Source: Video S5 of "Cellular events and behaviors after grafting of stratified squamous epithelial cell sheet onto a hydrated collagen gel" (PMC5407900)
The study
The authors grow normal human epidermal keratinocytes (NHEK) into stratified sheets on temperature-responsive culture inserts, detach them by cooling, and place them on a type I collagen gel as an in vitro model of grafting onto a wound bed. They follow the behaviour of the grafted sheet by time-lapse microscopy and tissue staining.

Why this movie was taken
Wound beds in the body contain many fibroblasts, so here normal human dermal fibroblasts (NHDF) were embedded in the collagen gel (1.0 × 10^5 viable cells per mL) as feeder cells to imitate connective tissue. The movie is a single-panel time-lapse phase-contrast recording covering a period of 2 days after grafting. The cells are not genetically modified and there is no fluorescent marker; colour tints do not report any molecule. The field includes part of the cell sheet and the fibroblast-containing gel. The frame interval and scale are not given, and no clock is printed.

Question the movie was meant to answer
How do the grafted epithelial sheet and its edge behave on a collagen gel containing fibroblasts during the first 2 days?

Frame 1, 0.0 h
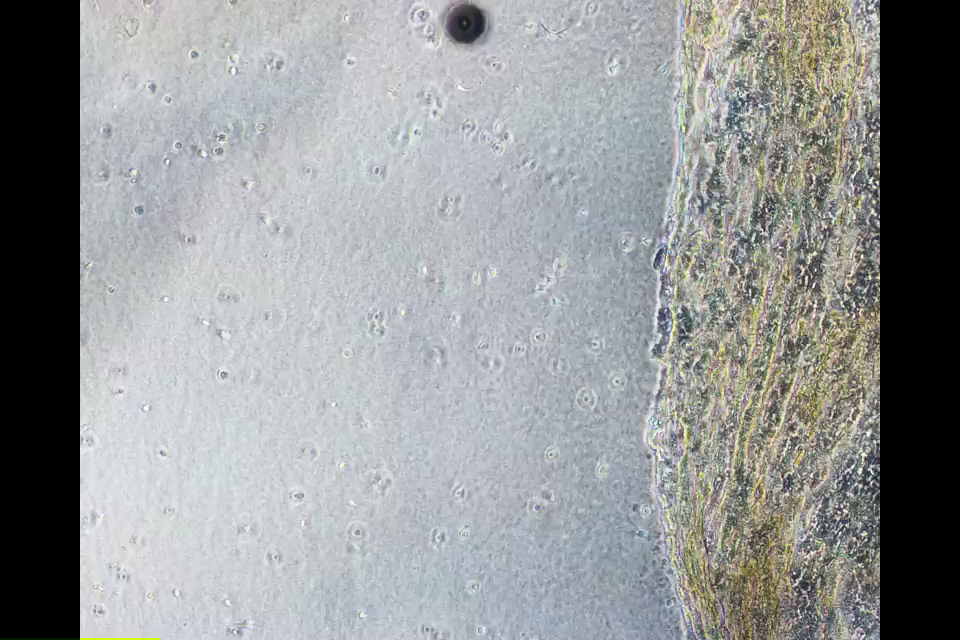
The grafted keratinocyte sheet is a stratified epithelium: basal cells, which can divide and crawl, lie beneath layers of flatter, differentiating cells, all held together by desmosomes and adherens junctions. Cooling releases the sheet with its cell-cell junctions intact, but its basal cells must form new integrin adhesions to type I collagen before they can pull on it. In skin wounds, freed edge keratinocytes then typically extend lamellipodia and lead their neighbours outward, while dermal fibroblasts supply growth factors such as KGF and contract and remodel the collagen. The experiment asks how the sheet and its edge behave when such fibroblasts share the gel.

At the start, the sheet has a sharp, nearly smooth border with no lamellipodia or outgrowing cells visible on the bare collagen, so migration has not begun. Lines running roughly along the edge through the thick, optically dense sheet are probably wrinkles left as it lost tension on detachment; they may also mean that its underside touches the gel unevenly. A few dark, rounded bodies at the margin could be loosened cells or small folds. The fibroblasts are scattered singly and mostly round, some in focus and others blurred into rings because they lie at different depths, which fits cells that have not yet spread along collagen fibres.

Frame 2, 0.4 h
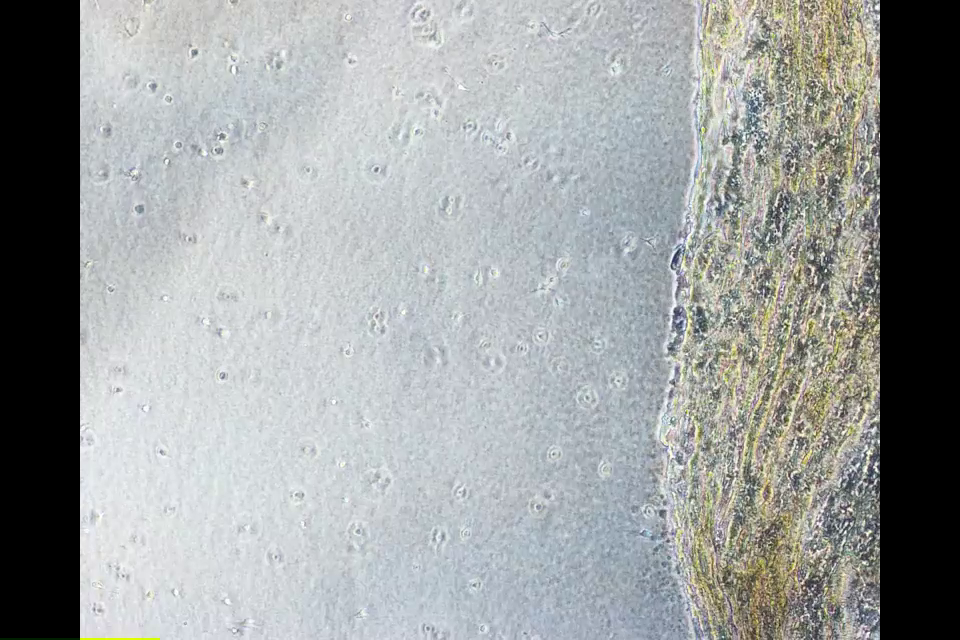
The grafted sheet is retracting before it has anchored, so at this stage tension within the epithelium outweighs its grip on collagen. The margin draws back toward the sheet's interior while distant fibroblasts hold still, which rules out simple stage drift. The dark marginal bodies travel with it, so the same border is shifting, with no sign that edge cells are being lost. Landmarks deeper in the sheet move less than the edge, and the lower border moves less than the upper, so the sheet is shortening unevenly and does not slide as one rigid piece. Actomyosin pulling through intact junctions is the likely cause; elastic recoil or settling of the wrinkles could contribute.

Fibroblasts near the graft shift very slightly the same way, perhaps because the sheet drags the gel surface through early contacts. One small cell just off the margin now shows branching processes, possibly a fibroblast beginning to spread, though focus could explain it. No keratinocyte outgrowth is visible.

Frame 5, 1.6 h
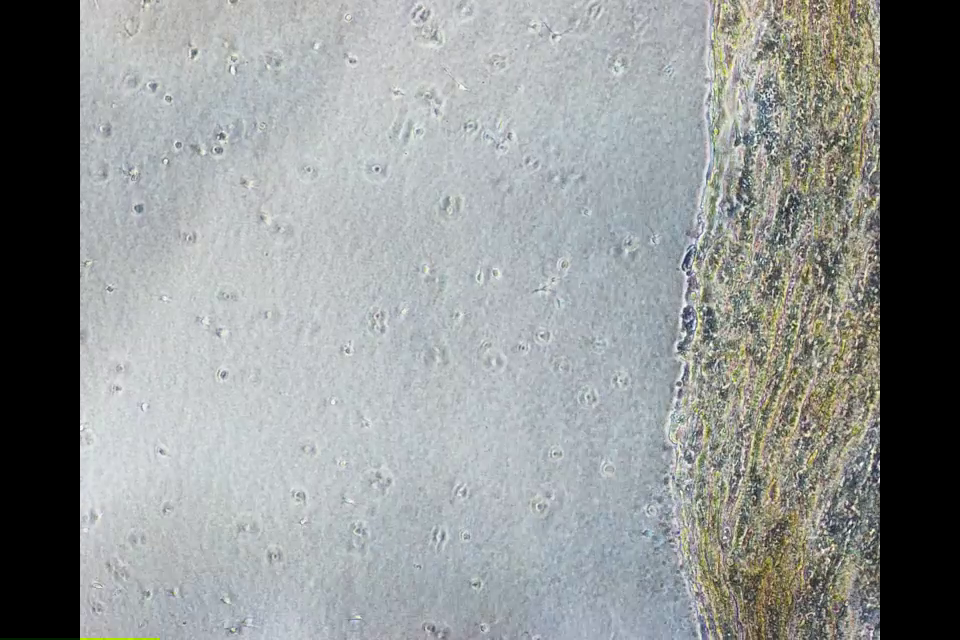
The grafted sheet is still shortening, so epithelial tension continues to outweigh its attachment to the collagen. Its whole visible border has drawn further inward, somewhat more in the upper part than the lower, and the dark marginal bodies stay with it, so the edge is not shedding cells. No lamellipodia or leading cells are visible.

The gel now gives better evidence of contact: fibroblasts nearest the graft have shifted slightly toward it, while distant ones stayed put. The sheet is therefore probably pulling on the collagen through weak or patchy integrin adhesions. Because the margin moves several times farther than these neighbours, it is likely slipping over the gel as well as dragging it.

Most fibroblasts remain compact, though a few show short, fine processes, consistent with early probing of collagen fibres. The branched cell near the margin looks less branched, which weakens the earlier suggestion that it was spreading steadily.

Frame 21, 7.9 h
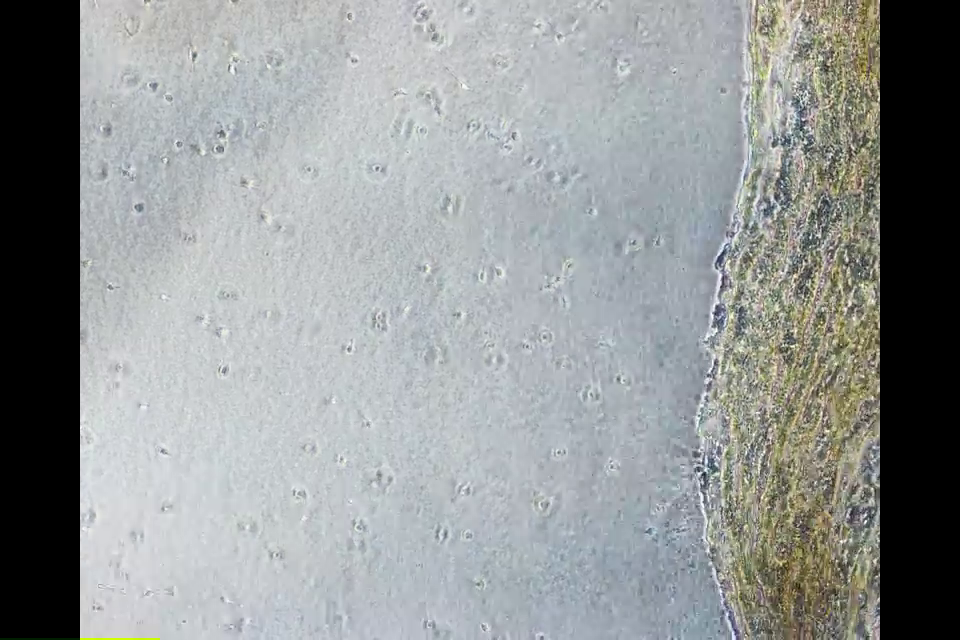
The grafted sheet keeps retracting for another six hours, without pause or reversal, so its cells still pull on one another more strongly than they hold the collagen. The upper border still retreats about a third farther than the bulge and lower border, a smaller difference than at first. The dark marginal bodies and nearby landmarks inside the sheet move almost together with it, so much of the shortening probably occurs farther inside, beyond this marginal strip.

Near fibroblasts shift only slightly toward the graft while the margin moves several times farther, which strengthens the case for slippage. A small round body uncovered near the upper margin then stays put as the edge withdraws; it could be a fibroblast previously under the sheet or a detached keratinocyte. Fine streaks fan out from the lower margin, perhaps strained collagen or retraction fibres at patches of stronger adhesion.

The border still shows no lamellipodia, and most fibroblasts remain compact, so neither re-epithelialisation nor widespread fibroblast spreading is evident yet.

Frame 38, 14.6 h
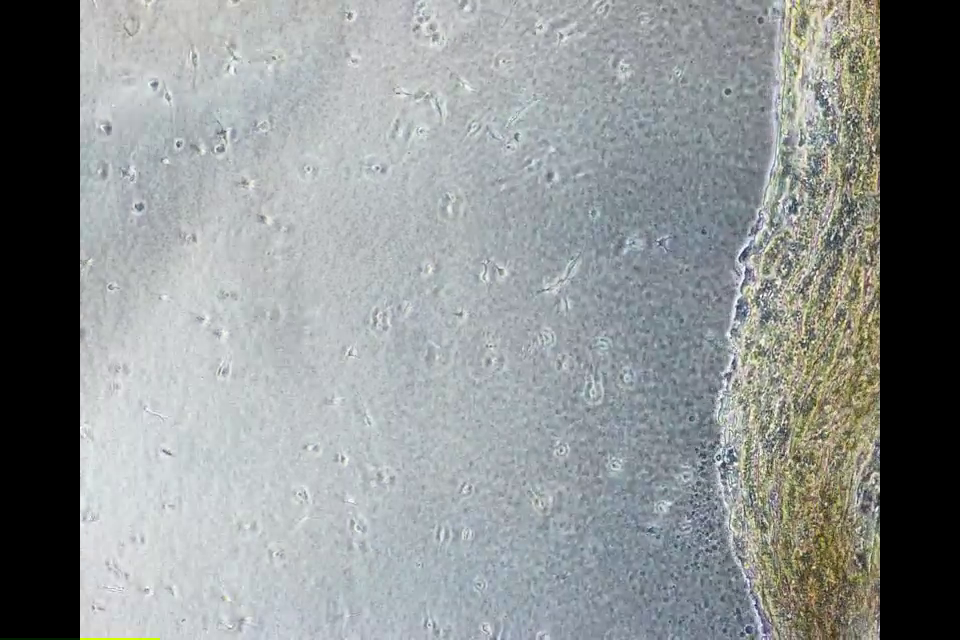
The dermal fibroblasts are now clearly spreading. Several cells that were compact have become elongated, forked or star-shaped, including a forked cell at mid-gel and a small stellate one nearer the graft. They have probably engaged collagen through integrins and polymerised actin into protrusions. Others remain round, so the response is patchy, and fibroblasts far from the sheet also extend, so contact with keratinocytes is not required.

The epithelial sheet meanwhile keeps shortening without a clear pause. Its margin retreats least at the lower bulge where streaks fanned out earlier, which fits locally stronger adhesion there. Fibroblasts near the graft shift toward it only a small fraction of the margin's distance, so slippage still dominates. The gel beside the graft looks more granular, and fine dark specks crowd the lower margin; these could be compacted collagen or cell remnants, though changed focus may contribute.

No lamellipodia or keratinocyte outgrowth are visible, so fibroblast spreading has not yet been accompanied by epithelial advance.

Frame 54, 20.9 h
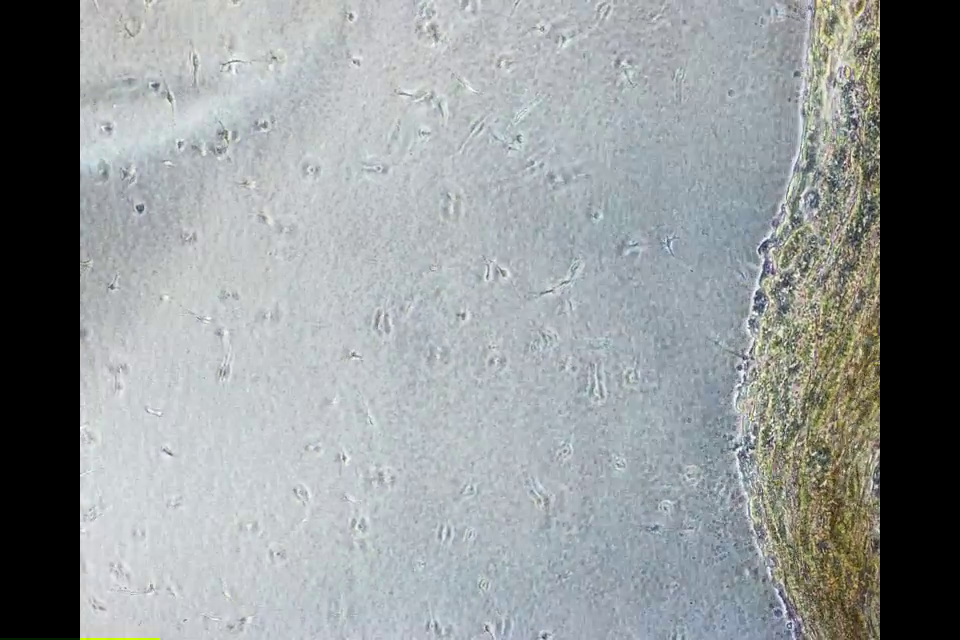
The dermal fibroblasts are spreading further, while the epithelium keeps shortening steadily with no sign of advance. The small stellate fibroblast nearest the graft has lengthened its arms, one reaching toward the sheet, and several cells far from it have also stretched into spindles. They are probably extending actin-rich processes along collagen fibres. One arm facing the graft is not enough to show guidance by keratinocytes or by strained collagen.

The margin again retreats least at the bulge, supporting locally stronger adhesion there. Nearby fibroblasts shift toward the graft by only a fraction of its retreat, so the sheet still slips as well as pulls. Just above the bulge, a thin, spiky structure emerges as the edge withdraws; it could be an uncovered fibroblast or a retraction fibre, and does not amount to keratinocyte outgrowth.

The granularity beside the graft has faded, so focus or illumination now explains it better than lasting collagen compaction.

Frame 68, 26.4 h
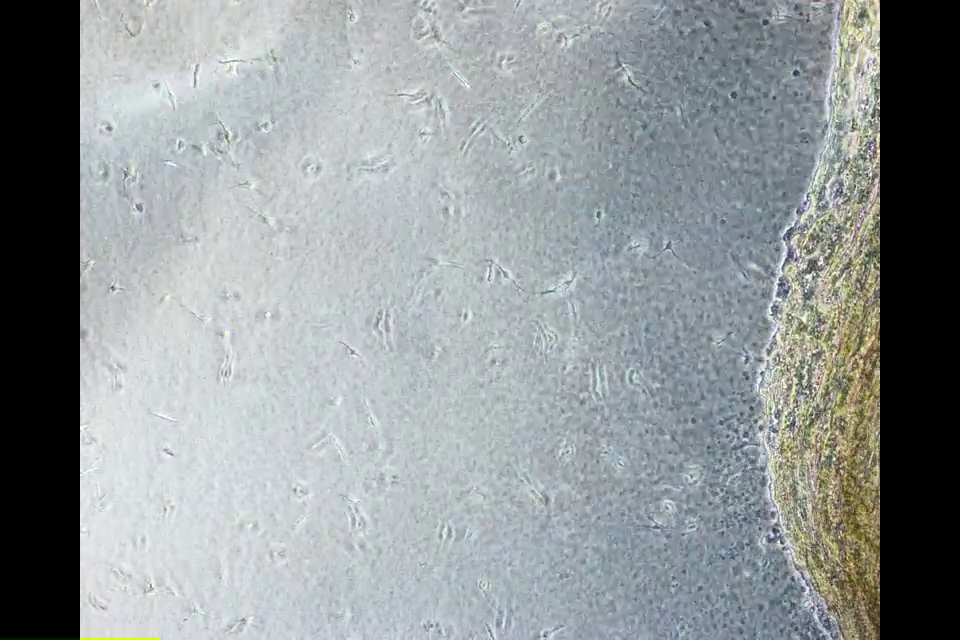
The keratinocyte sheet keeps shortening while its grip on the collagen appears to weaken further. The margin retreats well clear of the stellate fibroblast and its neighbours, which shift toward the graft by only about a tenth as much, so the sheet is slipping over the gel with little drag. The bulge retreats nearly as far as the upper border, so its proposed stronger adhesion has either given way or was never strong. Marginal tissue at the bulge also slides along the border toward its upper end, so contraction deeper in the sheet pulls it obliquely.

Below the bulge, a few dark, rounded cells now project just beyond the thick sheet and stay joined to it. They are probably marginal keratinocytes that have begun to hold the collagen and lag behind, though loosened cells are possible. No outgrowth is visible along the upper border.

The spiky structure above the bulge stays behind in the gel as the edge withdraws, and now lies separate as a small branched body. That favours an uncovered fibroblast over a retraction fibre. A spindle beside the upper margin is left behind in the same way. Elsewhere, more fibroblasts lengthen into spindles or branched cells, continuing their adhesion to collagen.

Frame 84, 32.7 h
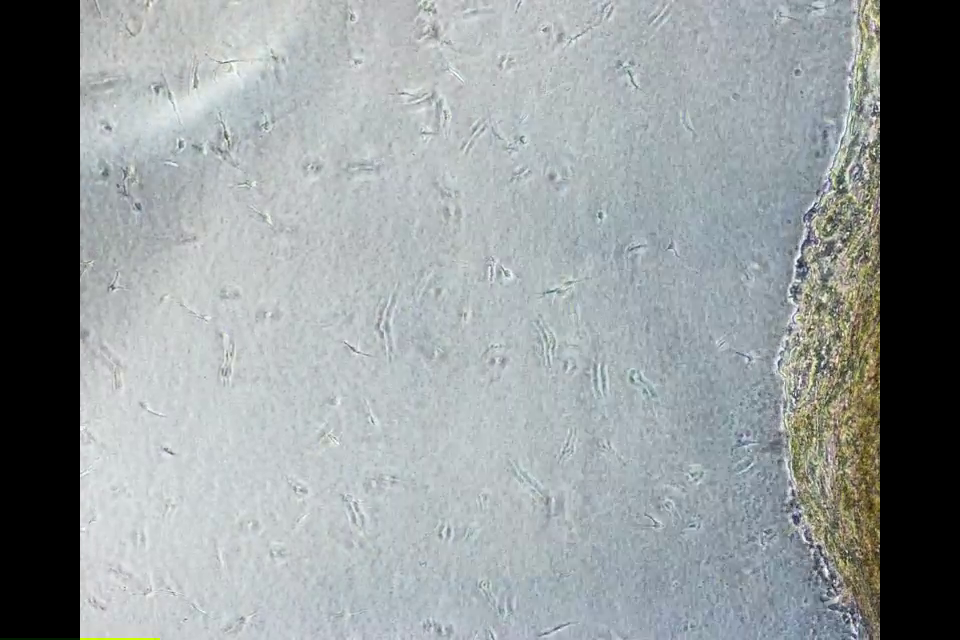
The keratinocyte sheet is still shortening more than a day after grafting, but its upper border now retreats at roughly two-thirds of its previous pace, so tension is falling or resistance is rising there. The dark marginal bodies and landmarks just inside move with the border, pulled by shortening deeper in the sheet. At the bulge this tissue slides along the border about as far as it moves inward. Actomyosin tension probably drives this; nearby fibroblasts barely shift, so slippage still dominates.

Along the lower border, the dark rounded cells have become a fringe one or two cells wide outside the thick tissue. They are probably basal keratinocytes left gripping the collagen as the overlying mass draws back, an early step toward outgrowth. The upper border has no such fringe.

The retreat isolates the branched body above the bulge, now a spindle with processes, and exposes elongated, fibroblast-like bodies just below the bulge.

The fibroblasts change in both directions. Several mid-gel cells lengthen, while the forked mid-gel cell shortens and the stellate cell loses visible arms. That could be protrusion with retraction, but focus may hide some arms.

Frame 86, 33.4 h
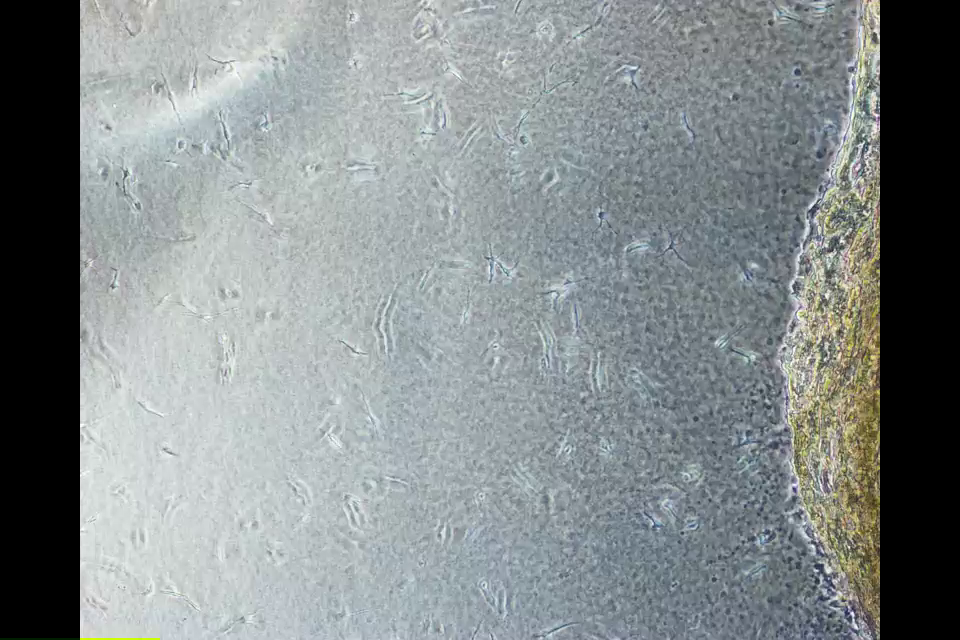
The keratinocyte sheet is still creeping inward. Its margin withdraws by a sliver along the whole visible border and its tissue slides a similar distance along that border, while the fibroblasts beside it hold their places. Cell-cell tension therefore still exceeds the sheet's grip on the collagen. The upper border shows no lamellipodia or leading cells. The fringe of dark, rounded cells outside the lower border persists, probably keratinocytes gripping the gel while the thicker tissue moves past.

The fibroblasts look abruptly more branched: the stellate cell shows several long arms, the forked mid-gel cell has more processes, and a compact body near the stellate cell now has fine extensions. Because these appear together with a gel-wide change in contrast and granularity, a shift in focus or illumination explains them better than a burst of protrusion. The stellate cell therefore probably never lost its arms, and the earlier suggestion of fibroblasts retracting as well as protruding is weakened. Fine processes gripping collagen are probably more widespread than single focal planes suggested.

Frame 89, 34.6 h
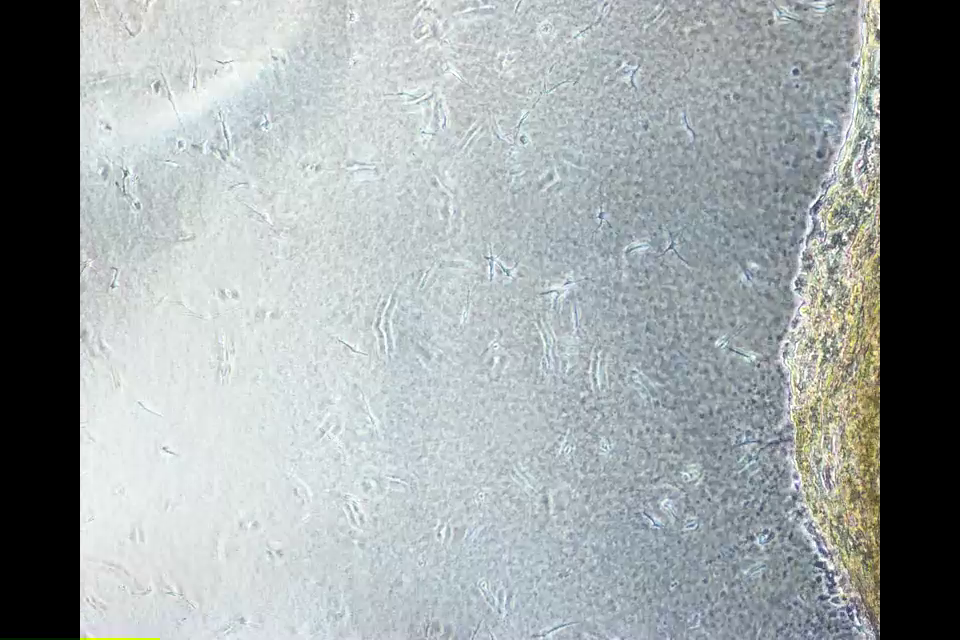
The epithelium is still moving slowly, although its outline hardly changes. Tissue inside the margin shifts slightly inward and slides somewhat farther along the border toward its upper end, while nearby fibroblasts stay put. Contraction deeper in the sheet is therefore still pulling marginal tissue across the collagen, increasingly sideways. The upper border and bulge show no lamellipodia. The lower border keeps its fringe of dark, rounded cells, probably keratinocytes with their own hold on the gel.

The fibroblasts hold their positions and shapes: the stellate cell keeps its long arms and the forked mid-gel cell keeps its processes, as expected of cells anchored in collagen. Fibroblasts farthest from the graft look fainter only because the gel there is more brightly lit, so they have not retracted. Just below the bulge, a thin dark process running to the epithelial edge is clearer; it probably belongs to one of the elongated, fibroblast-like bodies there, though a strained collagen strand is possible.

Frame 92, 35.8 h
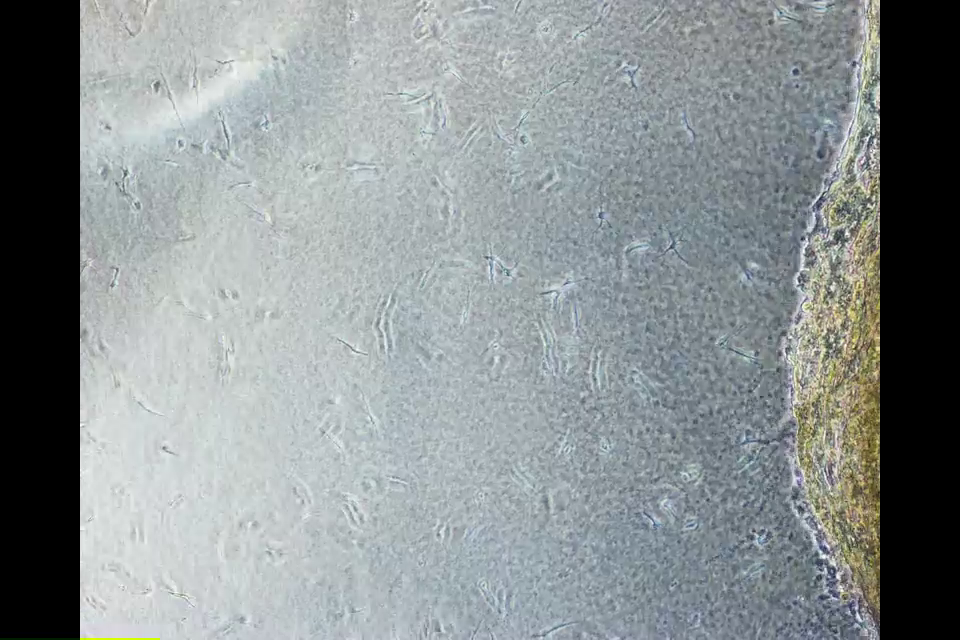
The keratinocyte sheet is still creeping inward and along its border. Its margin withdraws slightly along the bulge and upper border, while the stellate and forked fibroblasts hold their places, so the sheet is still slipping over the collagen with no measurable drag. The thin process below the bulge stays put as the edge draws back beside it, which favours a fibroblast anchored in the gel over a collagen strand pulled along by the epithelium. The upper border shows no lamellipodia, and outgrowth remains limited to the fringe of dark, rounded cells, probably keratinocytes, along the lower border.

The fibroblasts mostly keep their shapes. Far from the graft, one curved spindle looks slightly longer, and a faint body nearby is now clearly elongated. Slow protrusion along collagen fibres is plausible, but the gel there is also less brightly lit, which would make thin processes easier to see. The branched body near the lower margin likewise looks spikier, perhaps only through focus.

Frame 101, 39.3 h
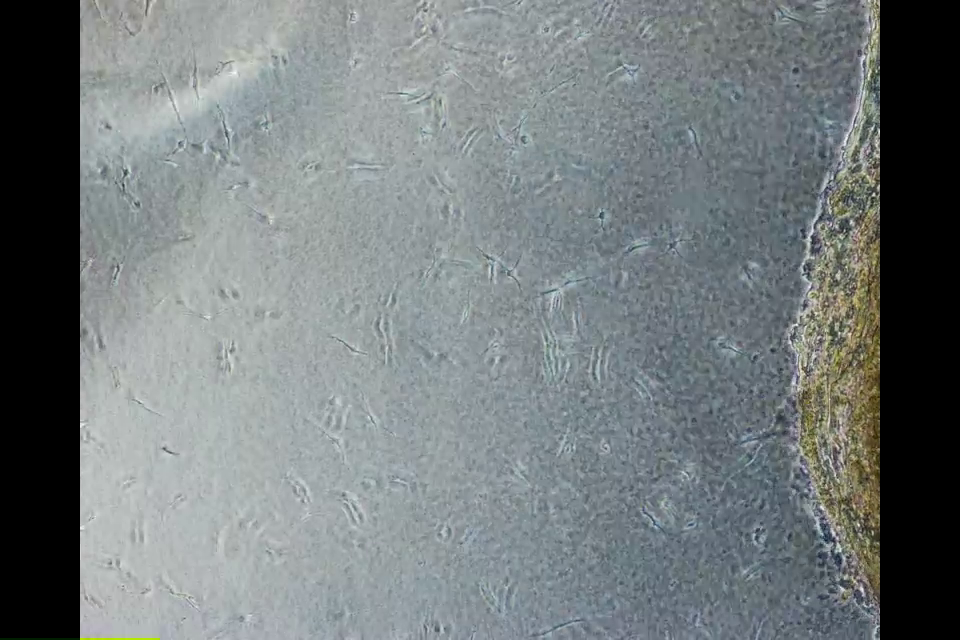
The keratinocyte sheet continues its slow retraction, so its grip on the collagen still does not balance the tension between its cells. The upper border and bulge have withdrawn slightly, and their tissue slides about twice as far along the border toward its upper end, while nearby fibroblast bodies stay in place. The edge carries its dark bodies with it and shows no lamellipodia there. Along the lower border, the fringe of dark polygonal cells, probably keratinocytes, is now up to a few cells deep at its lower end, so epithelial cells are occupying collagen outside the thick tissue.

The fibroblasts keep remodelling individually. The forked mid-gel cell has longer arms, its neighbour has stretched toward the stellate cell, and a spindle facing the upper border has lengthened, probably through actin-driven protrusion along collagen fibres. By contrast, the spindle beside the bulge loses a side process and progressively shortens on its graft-facing side. Focus may exaggerate this, but it revives the possibility that fibroblasts retract as well as protrude, and it argues against a uniform attraction to the sheet. The branched body near the lower margin looks compact again, so its earlier spikiness was probably a focus effect.

